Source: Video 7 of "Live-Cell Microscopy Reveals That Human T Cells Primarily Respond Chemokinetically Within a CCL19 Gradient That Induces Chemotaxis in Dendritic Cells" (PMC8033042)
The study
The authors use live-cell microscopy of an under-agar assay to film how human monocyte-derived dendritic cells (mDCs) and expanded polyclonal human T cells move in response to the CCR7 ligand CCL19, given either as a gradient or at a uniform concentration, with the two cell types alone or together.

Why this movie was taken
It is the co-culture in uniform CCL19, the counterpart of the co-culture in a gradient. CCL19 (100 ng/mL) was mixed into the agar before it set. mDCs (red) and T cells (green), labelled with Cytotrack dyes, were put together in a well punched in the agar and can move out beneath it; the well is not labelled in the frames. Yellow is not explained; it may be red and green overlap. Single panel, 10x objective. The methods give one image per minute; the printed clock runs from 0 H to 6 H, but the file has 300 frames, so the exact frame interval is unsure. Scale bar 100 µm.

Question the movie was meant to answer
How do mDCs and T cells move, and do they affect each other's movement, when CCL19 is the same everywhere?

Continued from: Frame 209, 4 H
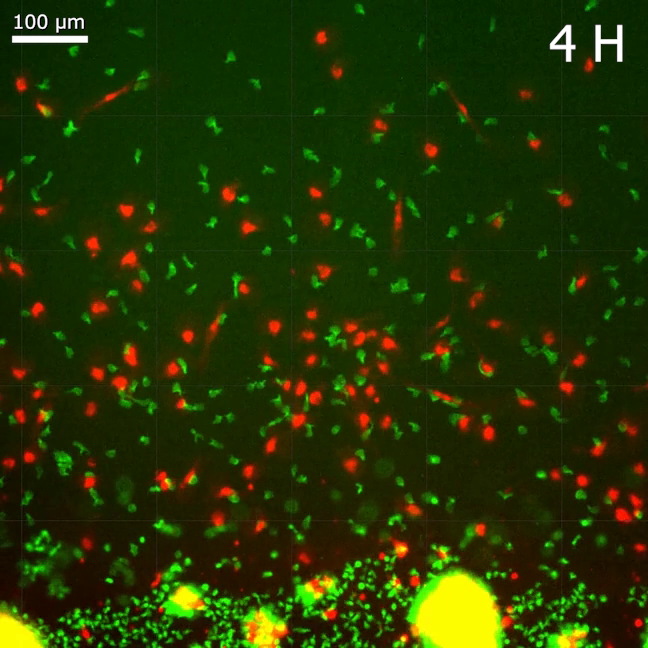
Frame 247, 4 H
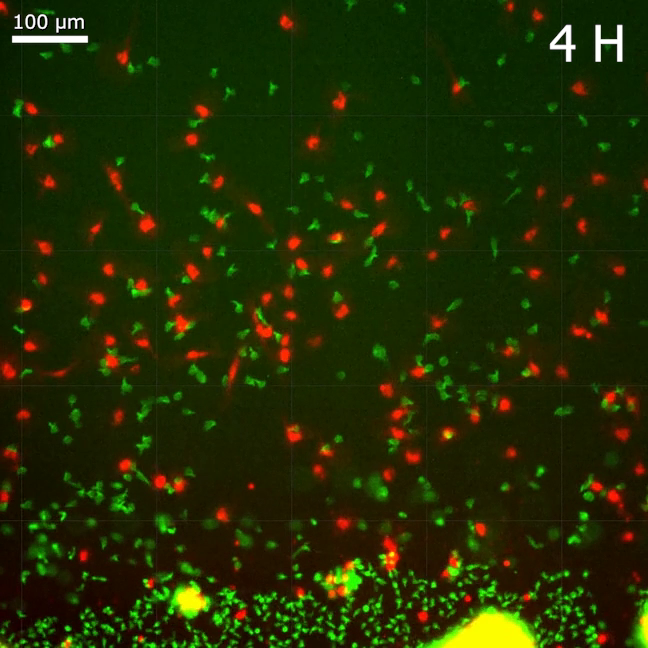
The mDCs reverse their stretched state, so the failure of rear release suggested last time was temporary rather than a lasting loss of contractility. One forward spindle creeps outward, draws in to a compact body by mid-interval and then moves back sideways. The other stays almost in place until late, when its body gathers at the inward end, leaving a faint process pointing outward. A fringe mDC does the opposite, stretching to about 80 µm within a few frames. Cells probably switch between anchored and released states, as actin-driven extension and myosin-driven retraction fall in and out of step.

The crowded central fringe breaks up: mDCs spread farther out and to both sides, leaving sparse agar. Random crawling away from high density would suffice. More mDCs now occupy the leading zone, while T cells stay scattered and several gather at individual fringe mDCs.

At the well margin, a small mDC group stays nearly fixed, probably held by adhesion. The large clumps recede without a burst of emerging cells, probably by slipping.

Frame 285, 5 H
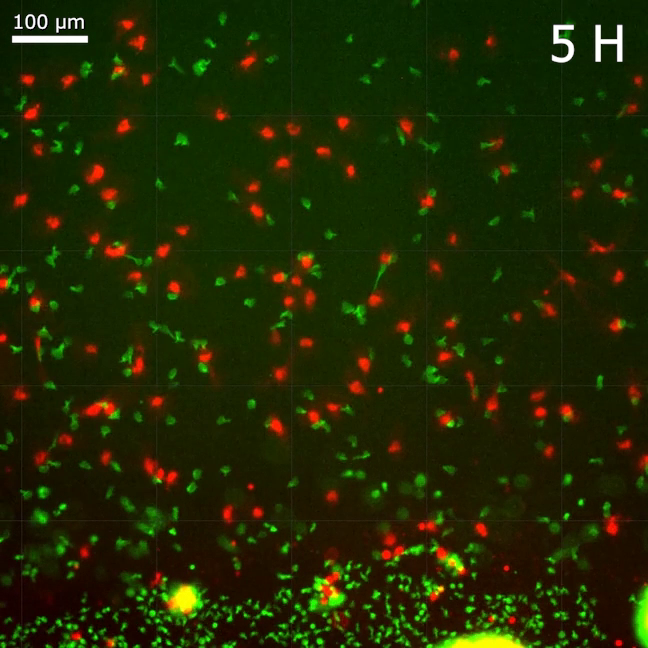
The mDCs keep diluting into the open agar: the outermost part of the field now holds nearly 20, up from about a dozen, while the crowded fringe on one flank loosens. Because cells still turn and mingle, random crawling down the density gradient is sufficient, and any self-made CCL19 cue must be weak.

Shape cycling continues. One T-cell-contacted fringe mDC stretches to roughly 80 µm, then gathers its body at the inward end, leaving a faint tail. T cells are beside it before and after, so contact alone does not dictate its shape. A flank mDC stays a thin spindle and swings its axis with little displacement, probably anchored. Another extends processes in several directions and stalls, as competing leading edges would.

T cells crowd a pair of fringe mDCs, then loosen. Elsewhere, one T cell ends drawn out between two mDCs, probably still adhering by its rear. The large well clump recedes further, again without a burst of emerging cells.

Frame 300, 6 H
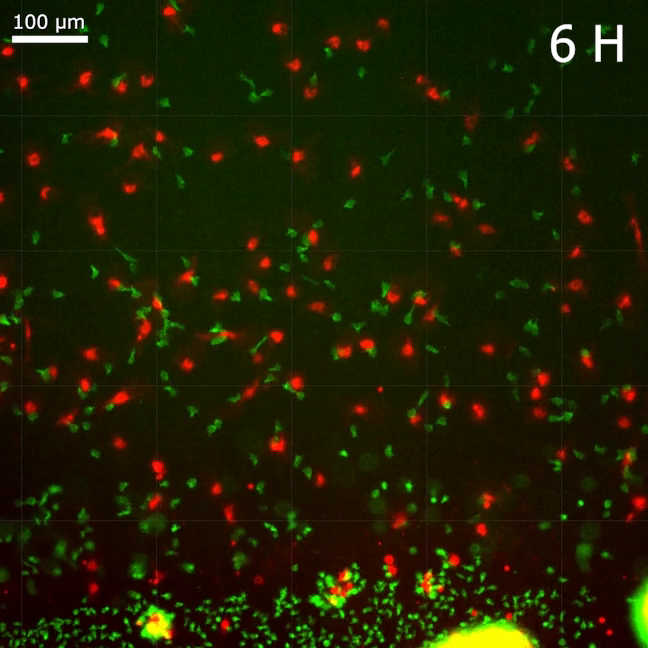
The mDCs and T cells keep dispersing to the end, and contact between them remains brief and has no consistent effect on mDC speed. One fringe mDC with a T cell drawn out at its rear barely moves at first, then crawls about 50 µm outward. It sets off while the T cell is still attached and keeps a similar pace until the T cell is left behind, still elongated. The T cell was probably adhering by one end, too weakly to hold the mDC.

Nearby, T cells crowd one mDC and a chain of them persists toward its neighbour. That mDC slows to a creep but does not stop, so adhesion could be a drag, or slow cells may simply collect T cells. Another mDC stretches sideways with T cells alongside.

Several central forward mDCs move farther outward, while others creep inward, which fits motility sustained by uniform CCL19 with weak steering.

At the well, two mixed clumps loosen, showing individual cells. The large clump shifts outward again, so its recession was probably passive drift.

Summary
CCR7 signalling probably sustains actin-driven crawling in both mDCs and T cells, while the agar confines them enough to move with little adhesion. Uniform CCL19 supplies no starting direction, but cells leaving a packed well still spread into empty agar. At 0 H most cells sat in a dense bank. By 1 H a mixed fringe lay well ahead of it, with turning T cells and a few fast mDCs in front. The mDCs moved outward most strictly in this first hour; the bias then declined, to roughly a third of its starting strength by 3 H, and stayed low. Leading mDCs kept fanning outward through 2 H, then turned sideways or back around 3 H while cells behind them still drained from the crowd. T cells showed a weaker bias throughout. From 4 H some forward mDCs cycled between thin spindles and compact bodies, probably as rear release lagged and recovered. By 6 H both types were scattered across the field. T cells met mDCs repeatedly, usually for only a few minutes, while mixed clumps and many T cells remained at the well.

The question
The movie answers the movement part fairly clearly and the interaction part only partly. Both cell types crawl actively; mDCs move at about 3–4 µm/min and hold their heading over several minutes, whereas T cells turn more. The study's companion movies help. mDCs alone in uniform CCL19 show the same early outward bias and decline, so T cells are not needed for it. Without chemokine far fewer mDCs emerge, and in the co-culture with a CCL19 gradient the mDC bias stays much stronger for hours while the T-cell bias remains weak. This fits mDCs being steered by gradients and T cells mainly being kept moving by CCL19.

Within this movie, mDCs with and without T-cell signal beside them crawl at nearly the same speed, and T cells lie near mDCs only slightly more often than chance predicts, so contact has no consistent effect on mDCs. The effect on T cells is less settled: in the T-cell-only movie with uniform CCL19, far fewer T cells emerge and most barely move. mDCs may therefore help T cells leave the well or stay motile, but this compares single movies whose cell loading and preparation may differ. Matched replicates with mDC-conditioned medium would test it. The dyes do not show CCL19.

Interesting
First, the mDC outward bias was strongest at the start and faded over about 3 H. mDCs may briefly make their own gradient by internalising CCL19, but persistent cells emptying from a crowded source are equally plausible. Confidence in the decline is high and in the cause low. Varying mDC density, imaging fluorescent CCL19 or blocking CCR7 internalisation would help separate these. One early leader reversed around 1 H, then regained an outward course and led until it left the field, so a reversal need not be permanent.

Second, some mDCs stretched to about 80–100 µm, stalled, then shortened. The cycling is clear in several cells; failed rear release is a moderately confident guess. Long mDCs also appear in the movies without T cells, so T cells are not required. Myosin and actin reporters, with ROCK or integrin inhibition, could test the mechanism.

Third, many T cells at the well covered only about half to two thirds the area of those under agar, although they were about as elongated. Confinement probably flattens the cells under agar, or the small cells may be unresponsive or dying. Confidence is moderate for the size difference and low for its cause. Viability dye, CCR7 staining and placing these cells under agar would distinguish the options.

